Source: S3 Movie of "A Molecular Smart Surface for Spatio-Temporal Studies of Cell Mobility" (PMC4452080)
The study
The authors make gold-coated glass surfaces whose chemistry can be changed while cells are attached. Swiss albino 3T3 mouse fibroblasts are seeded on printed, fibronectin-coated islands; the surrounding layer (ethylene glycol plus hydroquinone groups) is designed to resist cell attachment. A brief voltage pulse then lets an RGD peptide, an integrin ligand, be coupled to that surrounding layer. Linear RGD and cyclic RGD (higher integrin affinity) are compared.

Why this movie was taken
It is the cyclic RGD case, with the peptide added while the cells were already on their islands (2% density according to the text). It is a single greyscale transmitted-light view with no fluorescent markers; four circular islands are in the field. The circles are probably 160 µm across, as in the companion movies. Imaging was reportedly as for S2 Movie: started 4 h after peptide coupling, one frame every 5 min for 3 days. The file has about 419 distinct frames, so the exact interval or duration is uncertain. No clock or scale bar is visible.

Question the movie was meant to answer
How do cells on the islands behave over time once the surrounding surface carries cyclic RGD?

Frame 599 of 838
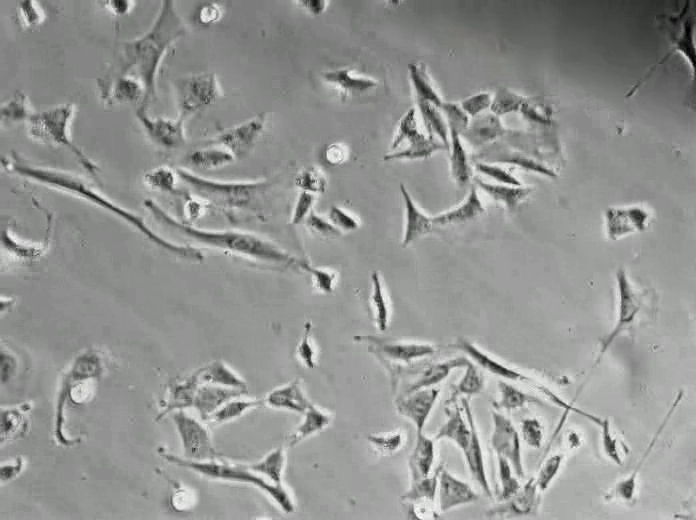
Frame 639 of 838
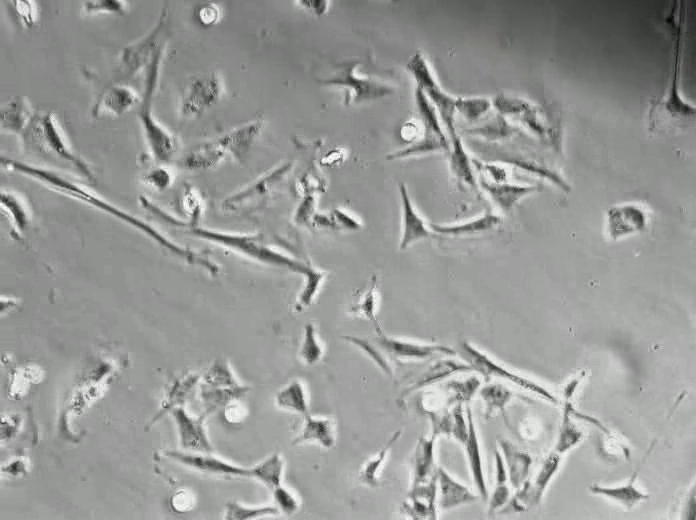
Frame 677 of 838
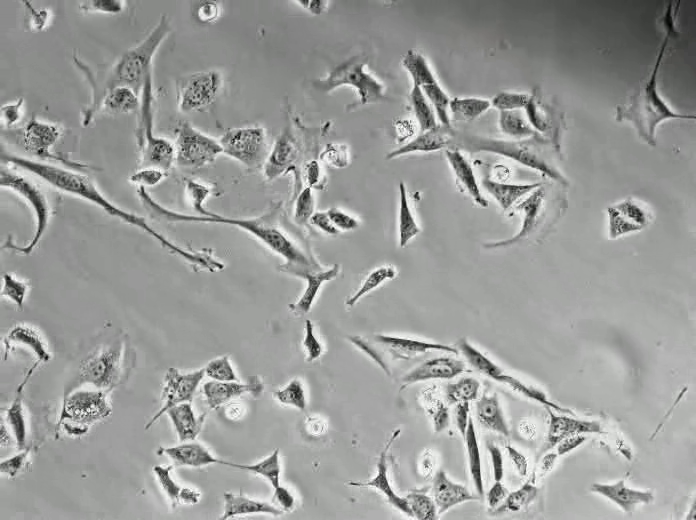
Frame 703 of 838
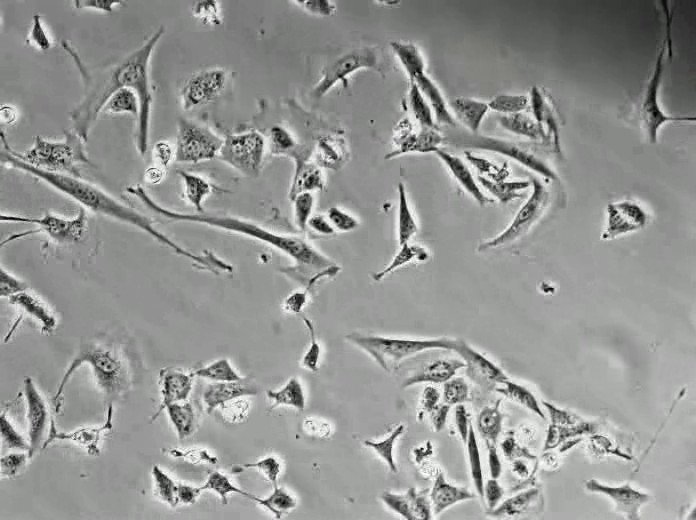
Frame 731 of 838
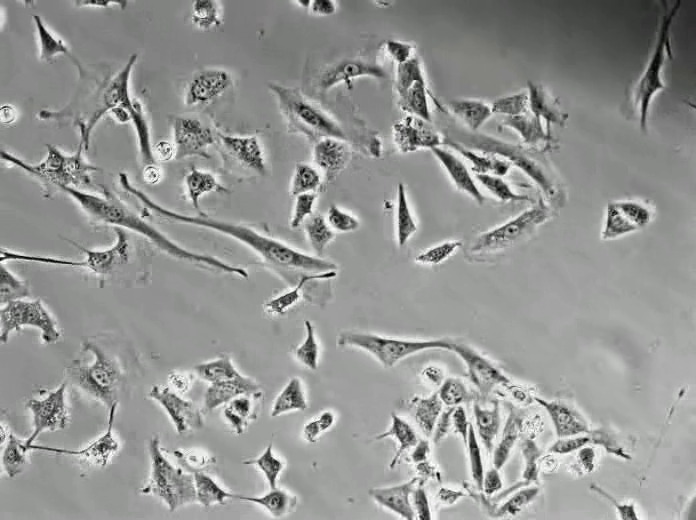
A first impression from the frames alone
A sphere elongates and blebs like a dividing cell, rounds again, then flattens as apparently one cell. Earlier notes left this sphere unresolved. It is still attached at frame 574 and a bright sphere at 598-622. It is elongated and lobed at 639, blebbed at 645, round again at 669-677 and oval at 693-703. By 731 it is one flat, granular cell, and it stays so to the end. The neighbouring cells can be matched one for one across this period and I see no added daughter. Rounding, elongation, blebbing, re-rounding and single-cell spreading would fit failed cytokinesis or mitotic exit without division. With the apparent early failure (frames 167-211), this suggests occasional polyploidisation on this surface. It is also a case of very long rounding that the cell survived. The alternative is reversible de-adhesion and blebbing with no mitosis.

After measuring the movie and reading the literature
Late cells stay rounded; one flattens undivided
A mouse fibroblast rounded up as if to divide, stayed round about four times longer than earlier dividing cells in the same film, squirmed and flattened again as what looks like one cell; 16 of 17 scored cells that rounded late in this film stayed round longer than any of the nine scored early, for a reason that is not known.

Whether this cell was in mitosis, and what happened to its DNA, cannot be tested: nothing labels chromatin, and the film is out of focus while the cell is round. What can be checked is shape and timing.

The shape change is real. In every retained frame the fibroblast is attached until 583, a smooth sphere from 589 to 631 (22 distinct frames), lobed and elongated at 633-641, blebbing at 643-647, compact until 677, then spreading, and flat by 721-731. One body is seen throughout and neighbours match one for one.

It is not alone. Of nine scored early roundings none exceeded 9 frames; of 17 scored late ones 16 did. With two omitted events this becomes 1 of 10 and 17 of 18 (p=0.00016). Of the seven that rounded after focus was restored, 6 exceed 9 frames. The readings are unblinded, the sampling incomplete and frames 373-527 unscored. So late rounding is longer in this one film; why is unknown.

Failed mitosis is my best account of the target (about 55%). Early cells with the same smooth onset split within a few frames, 6 of 9 clearly. Two later in-focus spheres hold chromosome-like figures: one divides, the other stays round for 66 frames and then lobes. But several facts pull the other way. Three of nine early outcomes are unresolved. Two of 17 late cells divide in two. Apparent single-cell respreading was judged in only 4 of 17, never by nuclei. And on linear RGD a blebbing, moving round cell lasting 19 frames also respreads as one, which is what stress rounding without mitosis would give (about 33%).

The same observation, with a 13-frame sphere beside it, removes the simple contrast between ligands. S2 still lacks the late crowd of spheres, but with one field each, cyclic RGD is not supported as the cause. The no-peptide film offers one readable case, round for 10 frames and then splitting.

Nearest in print is PMC12738901: light lengthens mitotic rounding and some cells never give two daughters. PMC4571092 shows fibroblasts failing a later step when adhesion is poor. New here is only the instance and one followed respreading.

The source paper says only that some cells divided after 20 h. Figures 2, 3, 5, 6, 7 and 8, S2 Fig and S1 Table were opened; none reports division outcome or rounding time. A histone reporter, replicate fields of both ligands and a sparsely lit control would decide.

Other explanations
1. Stress rounding and blebbing without mitosis (about 33%). For: blebbing, re-rounding, late culture; in S2 a moving, blebbing round cell respreads as one. Against: smooth stationary onset like dividing cells; chromatin-like figures in other late S3 spheres that are in focus.
2. Division with a hidden second daughter (about 10%). For: defocus, overlapping lamella, two-lobed shape at 633-647. Against: one body in every retained frame; neighbours match one for one. Furrow regression belongs to the favoured account; (250,109) splits at 303 and its parts stay pressed together.
3. Defocus makes the sphere or its duration (<5%). Against: 6 of 7 roundings begun after refocus exceed 9 frames.
4. Cyclic RGD as the cause of the late change (about 8%). For: no build-up in S2. Against: one field per ligand; S2 has late roundings of 19 and 13 frames; 6 of 9 early cells divide on the same surface, and 2 late cells do.
5. Occasional polyploidisation on this surface, including the 167-211 event: untested; DNA and nuclei cannot be counted.

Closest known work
NEAREST, opened: PMC12738901. Light dose delays mitotic rounding in label-free brightfield, and cells that round but give no two daughters within 8 h are scored as arrested; it notes temperature and medium can do the same. Same: long rounding without visible daughters. Differs: CHO cells, controlled dose. Left as new: only the instance, in Swiss 3T3 cells late in this cyclic RGD film, and the respreading of one followed cell.
PMC4571092 (opened): dermal fibroblasts become binucleate without adhesion, with beta1-integrin knockdown (about 26%) or on soft gels (about 23%). Differs: failure at the midbody stage after furrowing, no prolonged rounding described in the passages read.
PMC9520339 (opened): drug-arrested cultured lines die in mitosis or slip out. Differs: microtubule drugs.
PMC3208627 (opened): tetraploid 3T3 cells divide multipolarly in about 15-18%. Differs: tetraploidy induced with cytochalasin.
Abstract only: PMC10620154 (illumination prolongs mitosis), PMC2834648 (arrest then slippage in non-cancer cells), PMC3741384 (multilobular cells without adhesion).
Searches found no report on immobilised cyclic RGD monolayers.

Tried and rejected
- Bright-blob counts rise from about 2 to 9 after 573, but include halos and are inflated by defocus; durations were read by eye instead.
- Size-matched detector: 7 tracks >=15 frames in S3, 1 in S2, 6 in S1. It missed the 19-frame S2 sphere at (172,175), so it understates S2; S1 hits viewed are mostly texture or debris.
- My earlier statement that S2 has no late long rounding was withdrawn after a check.
- Averaged zooms to count nuclei: not decisive.
- Duplicate or spliced frames: none found.
- Ends of rounding have about +/-1-4 frames of error; (20,105) is still round at the end; sampling of events is not exhaustive.
- Cannot be run: blinded second reading, chromatin or DNA measurement, replicate fields.

